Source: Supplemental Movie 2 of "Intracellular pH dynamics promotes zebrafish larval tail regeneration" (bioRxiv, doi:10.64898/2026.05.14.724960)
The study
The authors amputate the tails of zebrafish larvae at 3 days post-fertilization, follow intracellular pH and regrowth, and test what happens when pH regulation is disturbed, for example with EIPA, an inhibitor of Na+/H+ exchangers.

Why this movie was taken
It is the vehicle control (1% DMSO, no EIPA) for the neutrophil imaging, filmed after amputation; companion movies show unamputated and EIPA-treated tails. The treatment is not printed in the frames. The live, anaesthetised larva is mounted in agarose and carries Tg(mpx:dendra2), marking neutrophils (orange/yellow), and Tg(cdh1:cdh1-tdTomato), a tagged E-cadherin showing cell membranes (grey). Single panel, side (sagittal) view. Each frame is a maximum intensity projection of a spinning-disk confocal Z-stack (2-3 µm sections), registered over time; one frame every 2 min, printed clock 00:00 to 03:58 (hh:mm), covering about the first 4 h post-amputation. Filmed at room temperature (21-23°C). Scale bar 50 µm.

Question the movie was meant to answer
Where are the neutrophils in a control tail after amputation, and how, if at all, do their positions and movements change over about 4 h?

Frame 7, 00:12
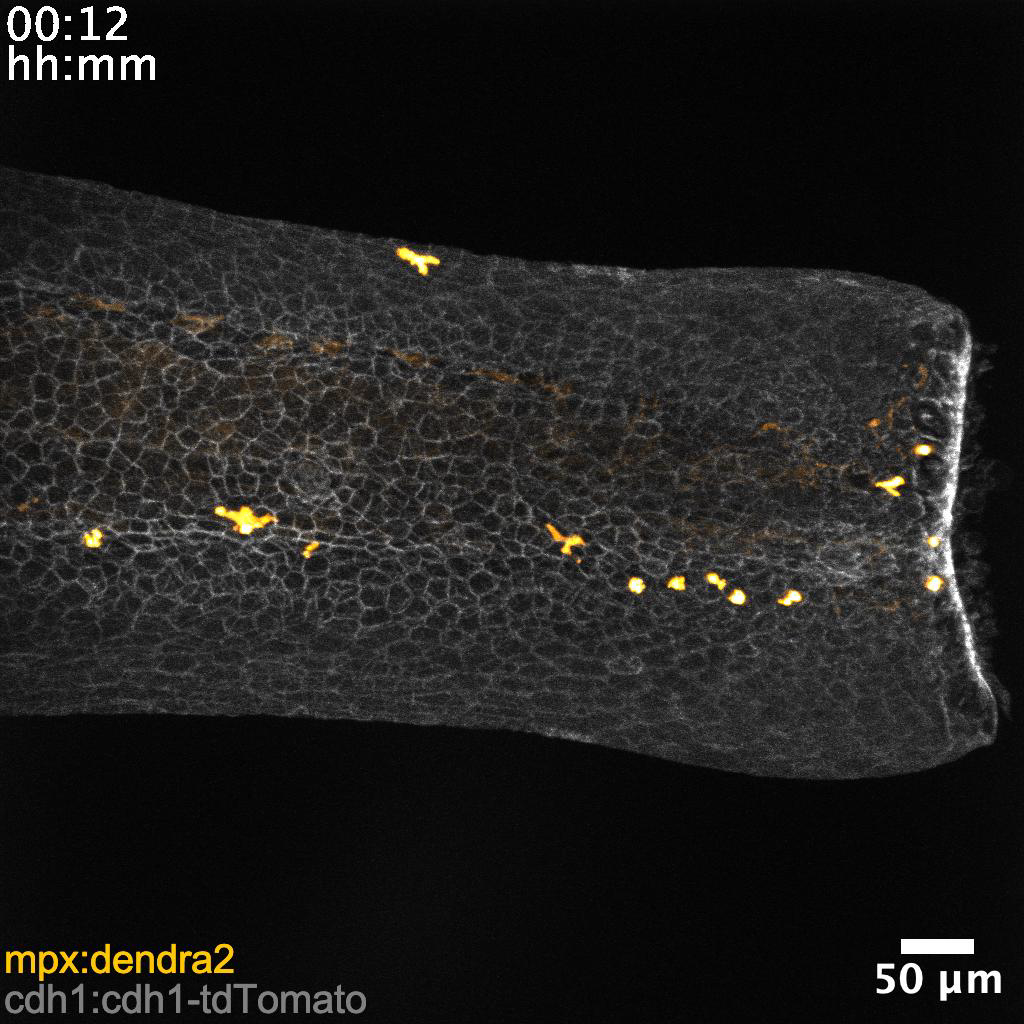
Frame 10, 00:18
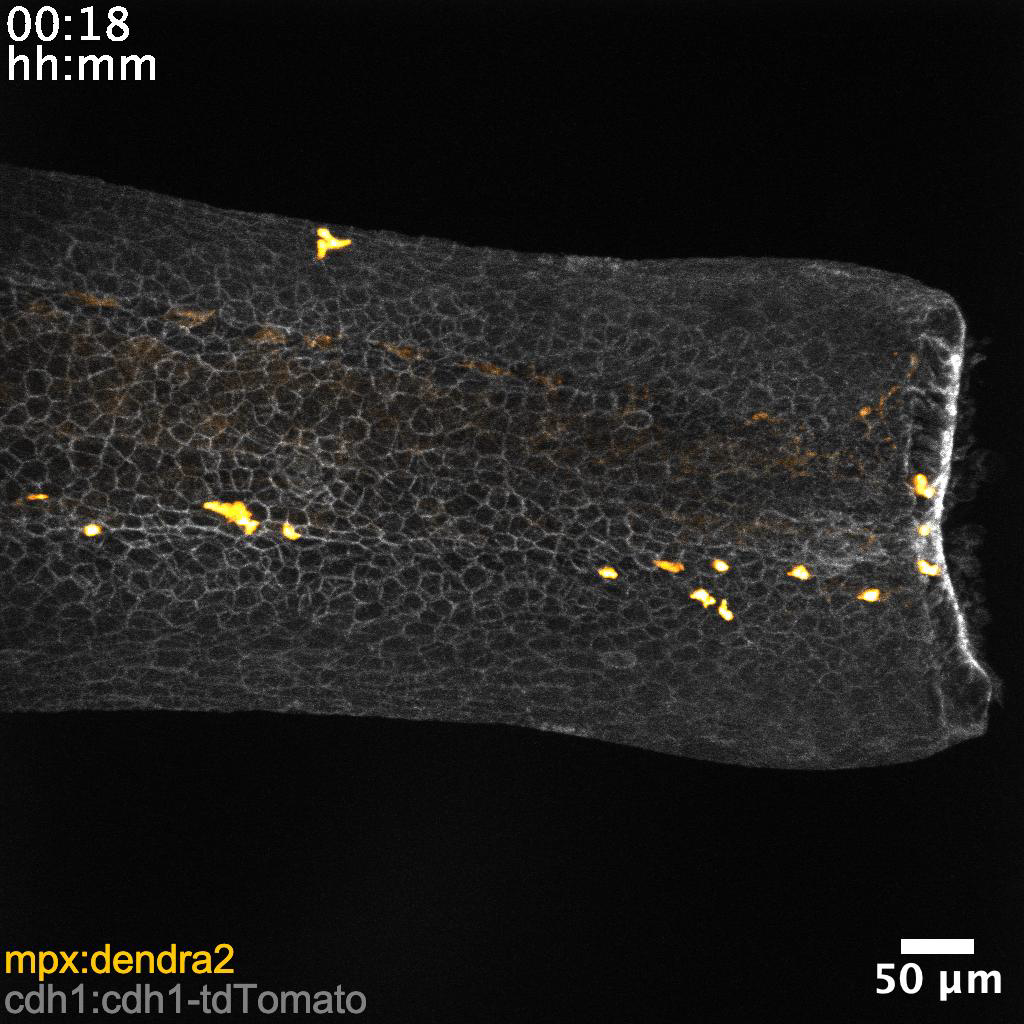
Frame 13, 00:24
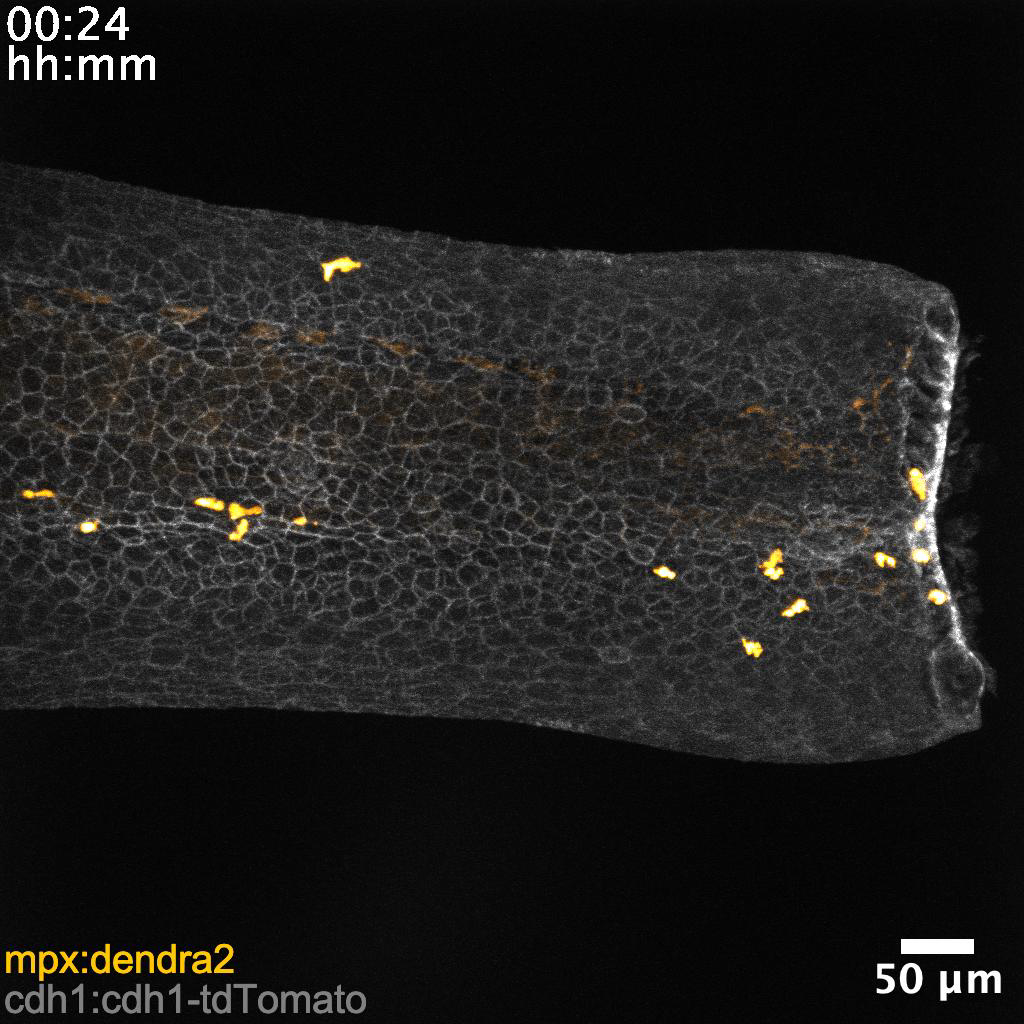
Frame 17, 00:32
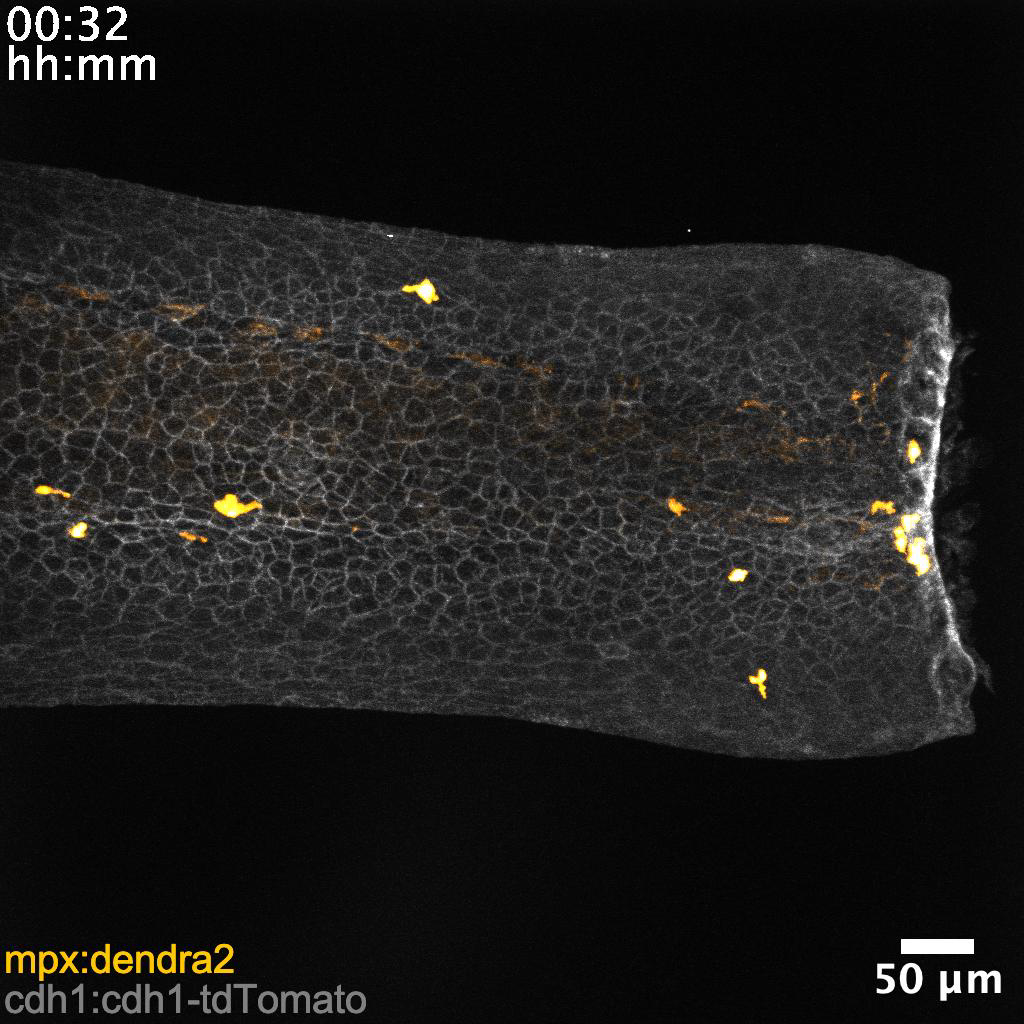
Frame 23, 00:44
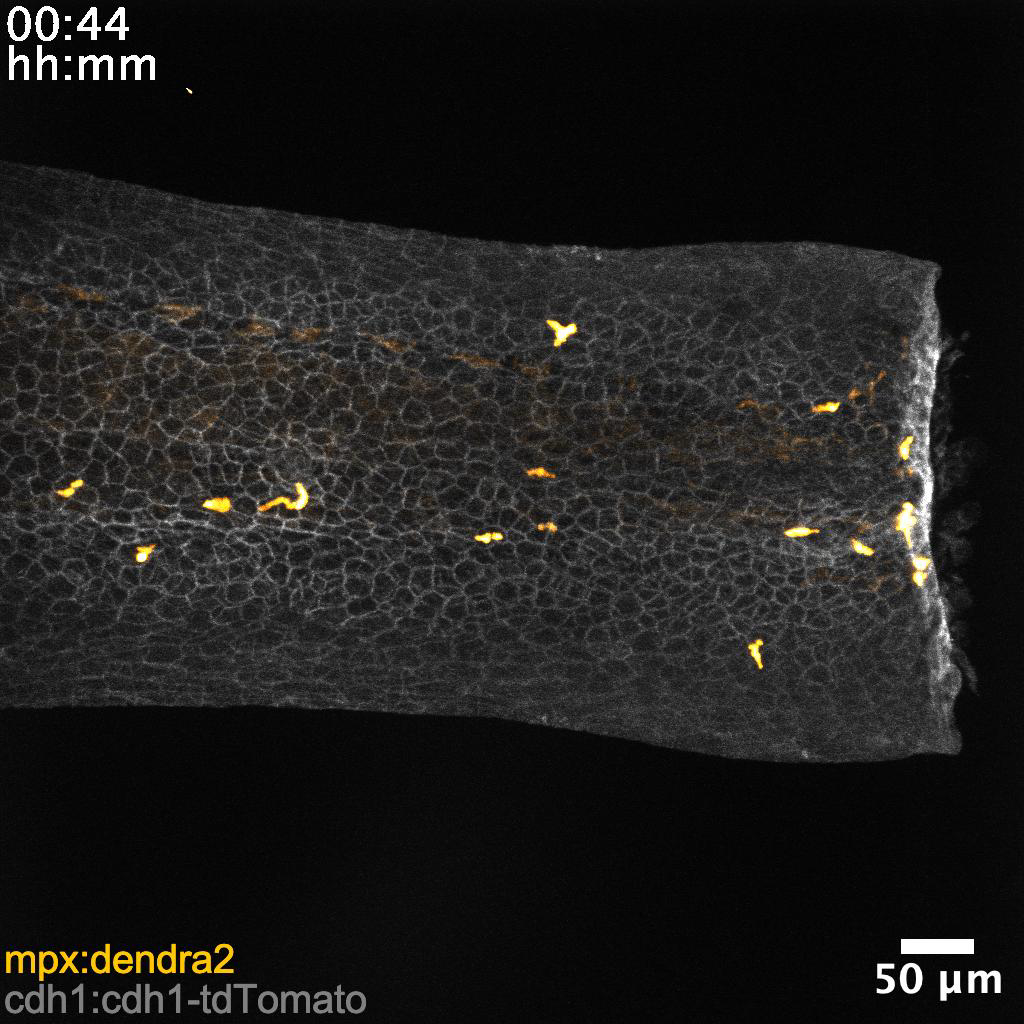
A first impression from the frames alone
Swollen or folded marginal epidermis resolves at about the time directed neutrophil recruitment ends. Seen: a ladder of large E-cadherin-outlined profiles appears beside the cut by about 00:12, mostly dorsally, and a rounded profile enlarges at the ventral corner by 00:24. They shrink or regain a normal mosaic between about 00:32 and 00:46, as the shortened edge re-lengthens. My notes put the end of net woundward neutrophil bias at about 00:32. Established: in zebrafish fins in hypotonic water, osmotic cell swelling at a wound can activate lipid signalling that attracts neutrophils. Inference: the attractive signal may last as long as the marginal cells are swollen or mechanically strained, so volume recovery could switch it off. Na+/H+ exchange can contribute to cell volume recovery, so EIPA could change how long this window lasts. One larva shows only a coincidence in time, and folding remains an alternative.

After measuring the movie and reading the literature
Cut fin edge briefly puckers, then flattens
In one control zebrafish larva, large E-cadherin-outlined pockets lie beside the tail cut for about 35 minutes while the edge is drawn tight and vanish as it relaxes, but neutrophils head for the wound again after the pockets have gone, so the pockets do not mark the end of recruitment.

What could not be tested comes first. There is one control larva, one projection and no volume marker, so whether the profiles are folds, fluid pockets or swollen cells is inferred.

The structure itself is real. Beside the cut, a row of large, dark, E-cadherin-outlined compartments appears from 4-6 min, is clear in the dorsal half until about 30 min, and is a narrow bright rim by about 44 min. A rounded ventral profile is largest near 14-20 min, about 1300-1400 um2 and 40 um across, and falls to about 255 um2 at 44 min. Ordinary epidermal cells here measure 115-136 um2. The corner-to-corner edge shortens from 362 to 294 um in 8 min and regains half its loss by 48 min, while the fin 200 um further in barely changes.

A gathered, sealing rim is the likeliest reading. In the nearest known study an actomyosin and junction cable contracts the fin fold within minutes, opposing cells join by 1 h, and the tissue then relaxes. Published osmotic swelling in this preparation is about 50% in volume and fades in 15 min. Against a pure folding account, the EIPA edge shortens more (388 to about 279 um) but shows only small rings and corner loops, and the ventral profile starts shrinking before the edge lengthens.

The proposed neutrophil link fails. After correction for tissue drift, cells 40-350 um away move woundward at 5.6 um/min in the first 24 min (8 of 8 segments). The direction is unclear at 24-46 min (3 toward, 2 away, of 6). At 46-90 min, with the profiles gone or nearly so, they move woundward again at 2.3 um/min, 95% CI 0.9 to 3.9 (13 toward, 2 away, of 16). Objects at the edge are most numerous at 80-100 min, although their total area is no greater than at 32-40 min. What remains possible is that the first wave fades with the profiles; that is one coincidence.

In the EIPA larva no neutrophil lies within 30 um of the edge before 72 min. This larva began with none near the cut, and EIPA slows neutrophils generally in the paper, so it cannot separate the explanations.

The source paper's Fig. 6 and Fig. S10 do not show the compartments or the edge time course. They do place early ROS at the fin-fold corners. Imaging ROS with membrane Z-stacks in the same larvae would test whether the pockets and that signal coincide.

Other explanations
1. Fluid-filled extracellular pocket between the epidermal sheets (0.25). For: dark, smooth, rounded; a neutrophil lies inside a dorsal outline at frames 6, 16 and 18. Against: overlap in a projection gives the same picture. Not separable here from a sealed fold.
2. Osmotic swelling of individual cells (0.1). For: E3 is hypotonic and basal cells swell in it. Against: published swelling is about 50% in volume, within 90 s, shrinking over 15 min; here about 10-fold in projected area and lasting to about 40 min. Projected area is not volume, and giant or fused cells were not excluded.
3. Mainly projection, the rim curling out of the Z range (0.05). Against: struts persist over many frames.
4. Separate claim, resolution of the profiles ends recruitment (0.03). Against: 13 of 16 segments move woundward at 46-90 min. A weaker form, that profiles prolong only the first wave, is not excluded: net approach fades in 24-46 min as they shrink, one coincidence in one larva. EIPA gives no support: the first object within 30 um of the edge is at 72 min, during edge relaxation, and 7 of 11 segments move woundward at 46-90 min with 0 away; but that larva started with no neutrophil near the cut and its neutrophils are slow.

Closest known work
Nearest opened: PMC3527495 (Mateus 2012, passages; 2 dpf). Actomyosin/alpha-catenin cable by 5-8 min, full contraction by 30 min, opposing edge cells joined by 1 h, relaxation at 1-3 h. Same: contraction, junction-rich edge, relaxation. Left as new: the transient E-cadherin-outlined compartments and corner profile, not described in the passages read, and their timing against neutrophils.
PMC7721437 (Kennard & Theriot 2020, passages; 3 dpf, E3): contraction in 15-20 min, similar after transection; basal clusters swell about 50% and shrink over 15 min. Same preparation; scale and duration differ.
PMC12916771 (2026, passages): states that isotonic bathing suppresses neutrophil recruitment and wound closure, and that osmotic swelling acts through nuclear-membrane tension. In the passages read, no test of what ends recruitment.
Not opened, listing only: PMC5790375 (collagen projections with epithelial extensions at the wound edge), PMC10245588 (NHE1-dependent neutrophil swelling and migration). Gault 2014 was not found in the searches.

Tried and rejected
Rejected: recruitment ending as profiles resolve; edge shortening as sufficient. Made unlikely, not excluded: single-cell swelling. Residual drift as the cause of the second woundward phase: drift-corrected, it remains 2.3 um/min. Band darkness was not used between conditions because the EIPA rim is too bright. First kymograph run gave no output. A check stopped at a scale-bar step after checking the main movie only, so the duplicate check was not done for the other movies; scale from a check (73 px = 50 um). EIPA chord at frame 23 is a debris jump; a median filter was used for half-recovery. Tracks are fragmented (197 and 130 fragments for about 15 cells per frame), so counts are of segments, not distinct cells.

